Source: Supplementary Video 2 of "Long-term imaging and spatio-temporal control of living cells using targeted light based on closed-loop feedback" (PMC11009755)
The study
The authors adapt a low-cost, open-source device (the DOME), which combines a camera microscope with a digital light projector, to image living mammalian cells inside an incubator (37 °C, 5% CO2) and to project light patterns computed from the camera images.

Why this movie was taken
It is a proof-of-concept test on a scratched cell monolayer, in the paper's example MDCK (canine kidney) cells; the movie itself does not name the line. The edge-detection program was run repeatedly and light was projected every 30 min for 6 h. A title card comes first. Left panel: brightfield image with a light-blue line, the contour the software assigns to the wound edge. Right panel: apparently the camera view of the projected near-UV (405 nm) pattern, shown in blue; this colour is projected light, not a fluorescent marker. 10x objective. Clock at top left of each panel, apparently h:min, ending at 06:00. Scale bars 0.5 mm.

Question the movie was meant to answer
Over the 6 h, where do the detected contour and the projected light lie relative to the cells and the scratch, and does either change?

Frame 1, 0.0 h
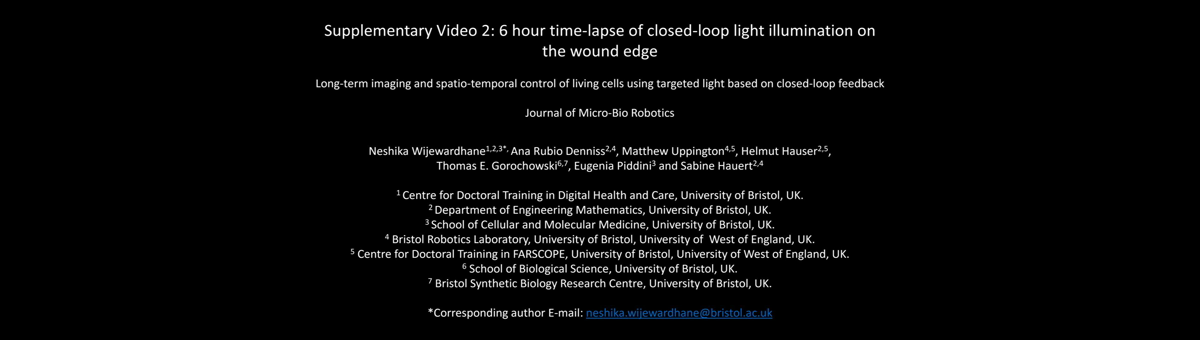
The system is a scratched sheet of cultured epithelial cells, probably MDCK canine kidney cells, the paper's example line, kept alive at 37 °C and 5% CO2. In intact MDCK monolayers, E-cadherin junctions coupled to actomyosin hold neighbours together, while integrin adhesions grip the substrate and contact restrains movement. A scratch gives the border cells a free edge. In other studies of such wounds, calcium and ERK signals spread back from the margin, Rac-driven lamellipodia push into the gap, some cells become leaders, and followers are pulled along through their junctions. Fronts typically advance some tens of micrometres per hour or less, often after a lag, so six hours might move the margin noticeably without closing a wide scratch.

The experiment asks whether software can find that margin in brightfield and keep 405 nm light on it, updating every 30 min. The light is not known to steer these cells; near-UV can be absorbed by flavins and porphyrins and generate reactive oxygen species, so a high dose could stress the edge cells.

This frame is only the title card, announcing closed-loop illumination of the wound edge. It shows no cells, contour or light, so the monolayer's starting state cannot yet be judged.

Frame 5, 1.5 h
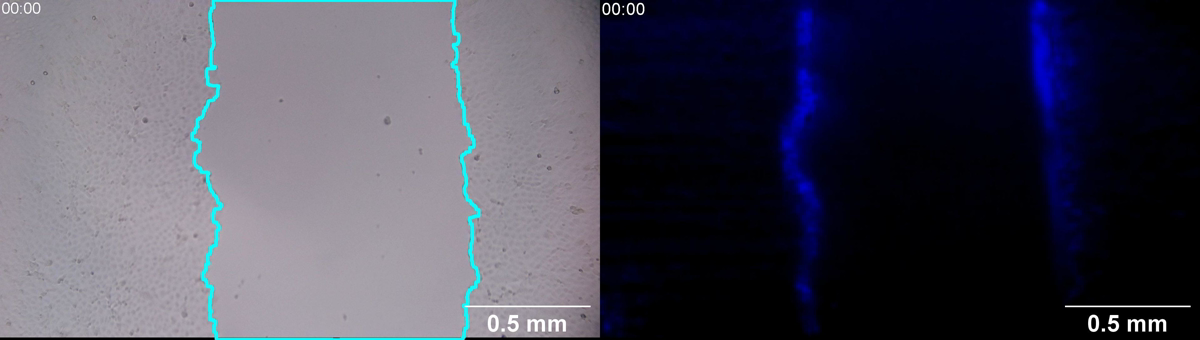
The wound is at its starting point: the panel clocks read 00:00, so this is the baseline, not 1.5 h of migration. Two sheets of cells, seen as granular texture in brightfield, face each other across a gap about 1 mm wide. One rounded body, 35-40 µm across, lies in the gap with finer debris and is probably a cell or doublet stranded by the scratch. The margins are jagged over tens of micrometres, probably because the scratch pulled cells away in junction-linked groups; that need not mean leader cells have formed. Lamellipodia cannot be resolved here.

The contour follows both cell margins; its segments crossing the gap only mark the limits of the view. The 405 nm light forms two bands, and one repeats its margin's main indentation, so the pattern is built from the cell edge and the distant sheets stay nearly dark. That band peaks about 25 µm inside its sheet and still covers the border cells. The other peaks about 50 µm out on bare gap along its bright half, fades along its length, and reaches its sheet as dimmer speckle, perhaps scattered by cells. Both are displaced the same way, possibly from imperfect alignment between projector and camera.

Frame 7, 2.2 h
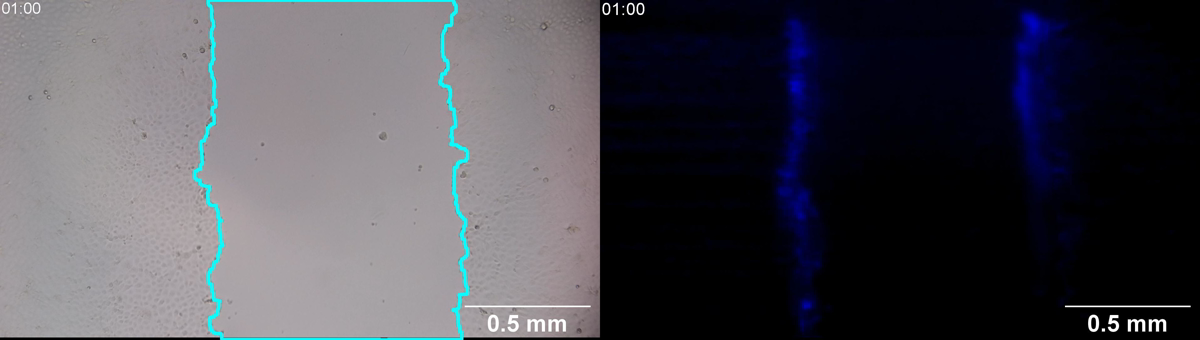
Both sheets have probably begun to move into the gap, though only slightly. Over the first hour (clock 01:00), the distance between the detected margins shrinks by about 50 µm on average, and once field drift is allowed for, each margin contributes roughly 20-35 µm. This pace fits slow crawling of junction-linked border cells, probably by lamellipodia too fine to resolve here, but each share is close to the error of contour and drift. Along the indented margin, the line turned ragged at 00:30 and then smoothed, more likely detection flicker than cells retracting and returning. The indentation's slide of about 60 µm along the wound is mostly field drift, since debris shifts the same way. The stranded body in the gap is still dark and compact.

The 405 nm bands are redrawn with the contour but have slipped further to the same side: they peak about 50 µm inside one margin and about 85 µm ahead of the other, so the misalignment has grown. Both bands have also dimmed by roughly a third, so the loss of light is not confined to the fading one. No blebbing or edge-cell loss is evident.

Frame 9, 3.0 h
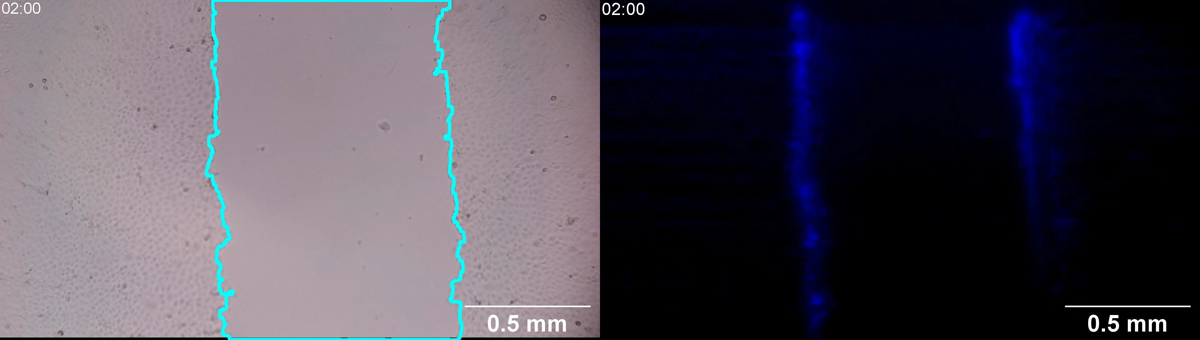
Both sheets keep closing the gap as collectives. Between 01:00 and 02:00 the detected margins approach by about 40 µm on average, while debris moves only a few micrometres along the closing direction, so true cell advance is more convincing than in the first hour. The deep indentation in one margin becomes about 35-40 µm shallower in successive steps. Cells in the recess probably advance faster than their neighbours, as concave edges do in other MDCK gaps, where actomyosin cables are strongest at such curves (PMC4510701), though contour smoothing could contribute. The notch in the opposite margin vanishes within a single update, more likely re-detection than cell movement. Behind the edges, cells stay in a packed cobblestone, consistent with intact junctions. The stranded body in the gap lengthens to about 55 by 40 µm and pales, probably a cell attaching and starting to spread.

The 405 nm bands stay displaced to one side, peaking about 50 µm inside one margin and 90 µm ahead of the other, so cells on one side are lit while the brightest light opposite falls on bare substrate. The fading band is now more continuous, so its earlier dimming was not a steady decline. No light effect on migration is evident.

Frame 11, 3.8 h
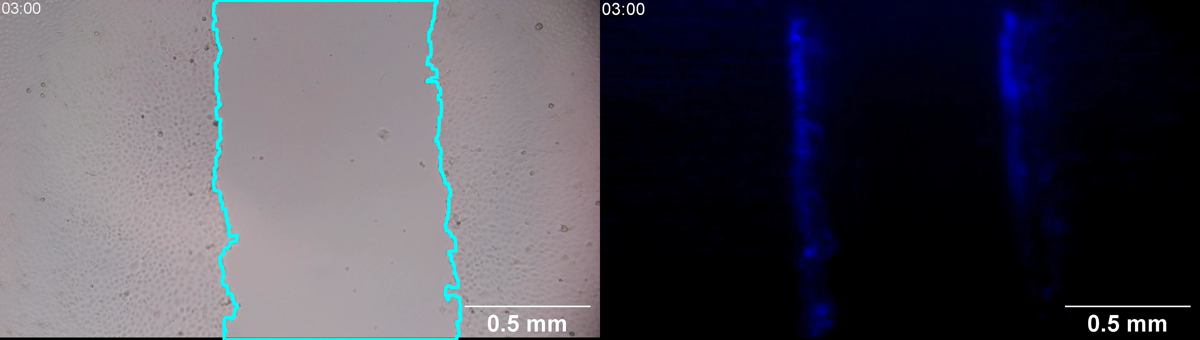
Closure continues at a similar pace, with one sheet somewhat ahead. The sheet under the fading band advances about 25-40 µm along the bright half of its margin between 02:00 and 03:00 and roughly 15-25 µm farther along. The opposite margin gains only 5-10 µm near its bright end, but about 20-30 µm in its filling recess and beyond. Gap debris barely shifts in the closing direction, so cell crawling explains both fronts better than drift does. The smooth, broad advance fits followers staying coupled to border cells; the brief contour spikes are not convincing leader cells.

The fading 405 nm band moves about 50 µm gapward, more than the margin it follows, while the other does not advance with its cells. Light therefore now peaks about 70 µm inside the slower sheet and 100 µm ahead of the faster one, so the loop responds to the contour but is slipping sideways. The slower sheet's marginal cells receive more direct light. Photo-oxidative stress could slow them, but differences in density or scratch damage could too, and no unlit control is shown. No rounding or detachment suggests overt toxicity.

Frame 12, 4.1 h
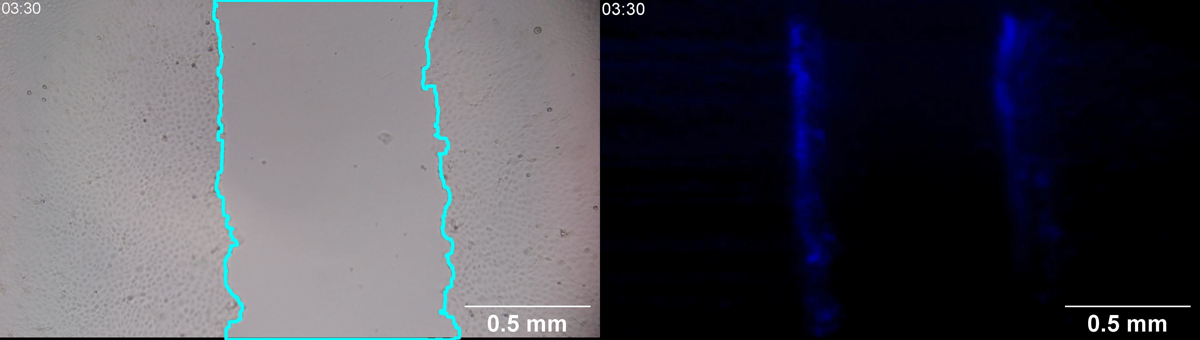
The closure is at its most lopsided in this half hour. Gap debris drifts about 5-10 µm toward the sheet under the fading band, hiding part of that sheet's movement; allowing for this, it advances about 10-30 µm along most of its margin. Its clearest gain is a bulge of about 25-30 µm near the bright end, where junction-linked cells may be crawling a little ahead of their neighbours. The square step beside the bulge and a sudden new notch look more like edge re-detection than a leader-led finger or a recoil. The opposite margin's apparent gain of 10-20 µm is mostly the same drift, leaving little certain cell movement there, except perhaps toward its dim end. The stranded cell in the gap is flatter and paler, about 50 µm across.

The fading 405 nm band copies the new bulge, moving gapward about 25 µm there, so the loop follows the software's edge whether or not cells moved. That light still peaks about 100 µm ahead of those cells, and the other band about 80 µm inside its sheet. The fading band's dimmer far stretch again suggests uneven dosing. The sheets behind stay packed, with no evident rounding.

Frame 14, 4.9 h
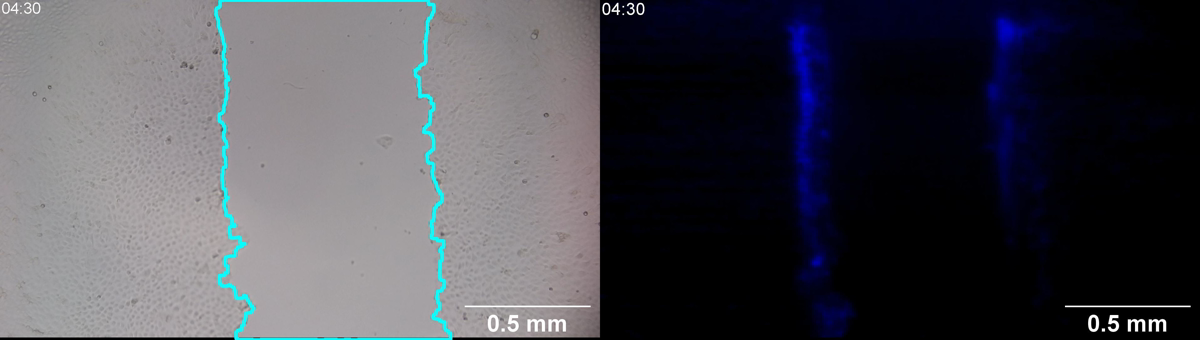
The sheet under the fading band keeps moving as a broad collective. Between 03:30 and 04:30 its middle and dim-end margin gains about 25-45 µm, slightly more of it in the first half hour, while gap debris barely shifts in the closing direction. Followers probably kept pace through their junctions as slower border cells caught up with the bulge near the bright end. That bulge persists across both updates, so it was probably partly real advance, although its square step still looks like detection error.

The opposite margin gains about 12-25 µm in most places. Near its dim end one bump of packed cells pushes forward about 50 µm, the fastest part of that sheet and perhaps an early multicellular protrusion. Beside it the line becomes deeply jagged, with about 20 µm of apparent retreat; with no visible tearing, that is more likely re-detection than recoil. The stranded gap cell keeps spreading, to nearly 60 µm long.

The 405 nm bands shift gapward by an average of about 15 µm on one side and 25 µm on the other. They now peak about 80 µm inside one margin and 95 µm ahead of the other, so the lighting asymmetry persists without visible toxicity.

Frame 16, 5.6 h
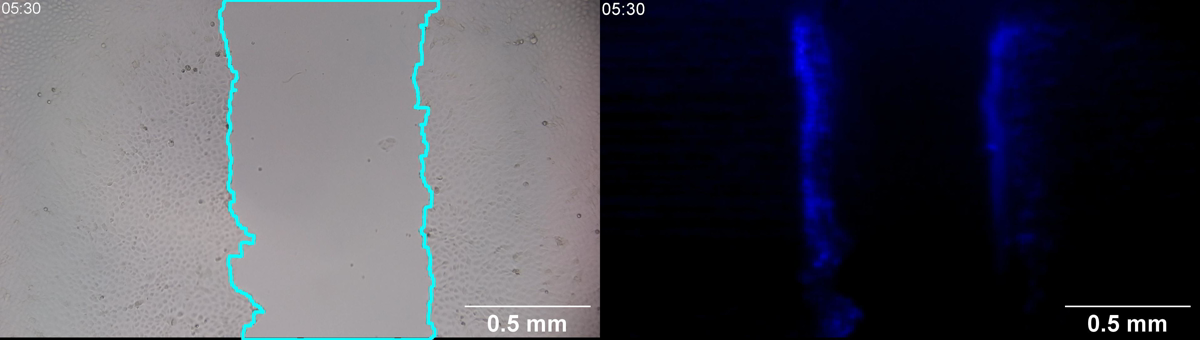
Both sheets keep crawling inward as coupled collectives, and the detected gap narrows by roughly 55 µm on average, to about 0.78 mm mid-wound, well short of closure. The sheet under the fading band advances about 30-60 µm along its middle and dim-end margin, split evenly over both updates. Its bulge near the bright end gains only about 20 µm, so the neighbouring border cells are probably catching up, with followers held to them by junctions.

The opposite margin gains about 20 µm along most of its length once drift is allowed for, at a steady pace. Near its dim end, the deep notch smooths within one update, supporting re-detection. The neighbouring bumps persist and creep about 25-40 µm forward; packed cells fill them, so they are probably real multicellular protrusions, but leader cells cannot be identified.

The 405 nm bands follow these contours, still peaking about 90 µm inside one margin and 100 µm ahead of the other, so border-cell dosing remains unequal. The fading band has reached the stranded gap cell, which scatters it brightly and has gone on flattening under that light. The sheets stay packed, without evident rounding.

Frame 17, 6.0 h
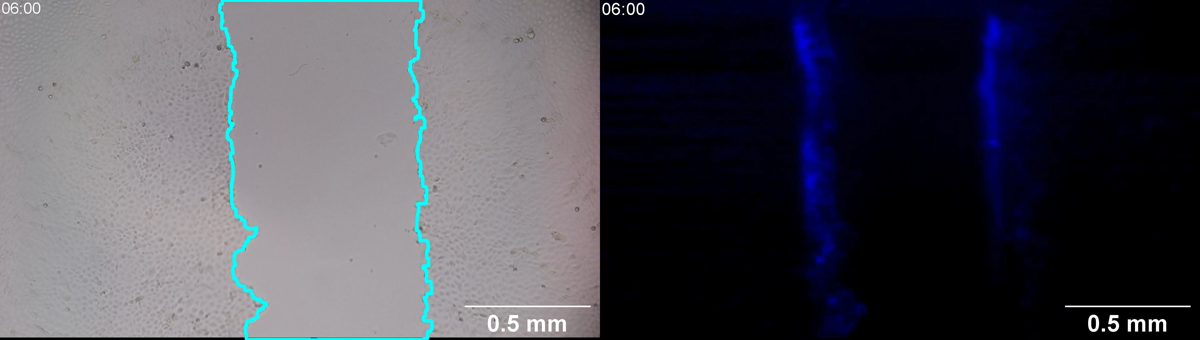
Both sheets end the movie still closing the wound as coupled collectives, each gaining about 12 µm on average in this last half hour. The sheet under the fading band gains up to about 20 µm in places, while the field slides along the wound but barely toward closure, which fits continued crawling. The old square step softens, as expected of detection error. The opposite margin hardly moves mid-wound but gains 10-20 µm toward its dim end, where both multicellular bumps persist.

Over six hours the gap has narrowed from about 1.03 to 0.74 mm, and the contour has mostly stayed with the cell margins. The 405 nm bands follow it but end displaced to one side, peaking about 90 µm inside one margin, a few cell rows behind its border cells, and about 105 µm ahead of the other, on bare substrate. The stranded gap cell or doublet, round at the start, is now a thin, spread shape about 80 by 55 µm. It lies at the flank of the light band, so near-UV has not visibly made it round up. Cells in the sheets also stay packed without evident rounding; without an unlit control, any light effect on migration remains unknown.

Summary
The system is a scratched epithelial sheet, probably MDCK. In other studies of such sheets, border cells crawl into free space on integrin adhesions and Rac-driven lamellipodia, while cadherin junctions pull followers along. Here, software outlined the margin and redirected 405 nm light to it every 30 min.

At 00:00 two packed sheets faced a gap of about 1.03 mm. Both advanced as coupled fronts, and the gap narrowed to roughly 0.98 mm at 01:00, 0.89 mm at 03:00, 0.82 mm at 04:30 and 0.74 mm at 06:00, without closing. Allowing for field drift, the sheet under the fading light band gained about 170 µm in six hours and the opposite sheet about 120 µm. One recess filled between 01:00 and 03:00, and two bumps on that margin grew later. A rounded cell or doublet stranded in the gap attached and spread, from about 40 by 35 µm to 80 by 55 µm. No clear rounding or detachment appeared in the sheets. Single lamellipodia, leader cells and signalling cannot be resolved.

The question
The contour lies along both cell margins throughout and moves gapward with them (01:00, 03:00, 04:30, 06:00), despite brief notches and steps that look like detection errors. The two light bands are also redrawn and end farther gapward, so illumination is updated with the wound.

The light does not stay on the edge. The panels share one field: the stranded cell and the granularity of the sheet coincide in both to within about 10 µm across the wound. Both bands are displaced the same way, peaking about 25 µm inside one margin and 50 µm ahead of the other at 00:00, 50 and 85 µm at 01:00, and 90 and 105 µm at 06:00. Light thus comes to peak a few cell rows behind one margin, with just under half that brightness at its border, and on bare gap beside the other, where mostly dim speckle reaches the sheet. The cause, perhaps projector-camera alignment, is not shown.

This movie has no unlit control, so it shows no effect of light on the cells. The paper's other movie, an MDCK scratch with no projected pattern visible, narrows by about 235 µm in its first six hours, against about 295 µm here. The wounds are not matched, but nothing suggests that light slowed closure.

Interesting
First, the sheets advance unequally, by about 1.4 to one. The asymmetry is fairly certain, its cause is not. The slower sheet's marginal cells may receive more near-UV and suffer oxidative stress, but density and scratch damage may differ. Against overt toxicity, the stranded cell kept spreading after the band reached it at 05:00. Mirroring the offset, adding unlit wounds and imaging a ROS sensor would separate these.

Second, the deep recess advances about 60-75 µm between 01:00 and 03:00, while neighbouring margin gains about 10-30 µm. In other MDCK gaps, concave edges advance faster and carry the strongest actomyosin cables (PMC4510701), which could explain this, though contour smoothing may contribute; I am moderately sure. Patterned wounds with labelled myosin and laser cuts could test it.

Third, two bumps about 0.3 mm apart advance roughly 75-110 µm from 03:00 to 06:00, against about 55 µm mid-margin. Packed cells fill them, so they are probably real and may be early multicellular fingers; I am unsure they have leaders. Higher magnification with actin and nuclear labels, then ablation of tip cells, would show whether leaders drive them.

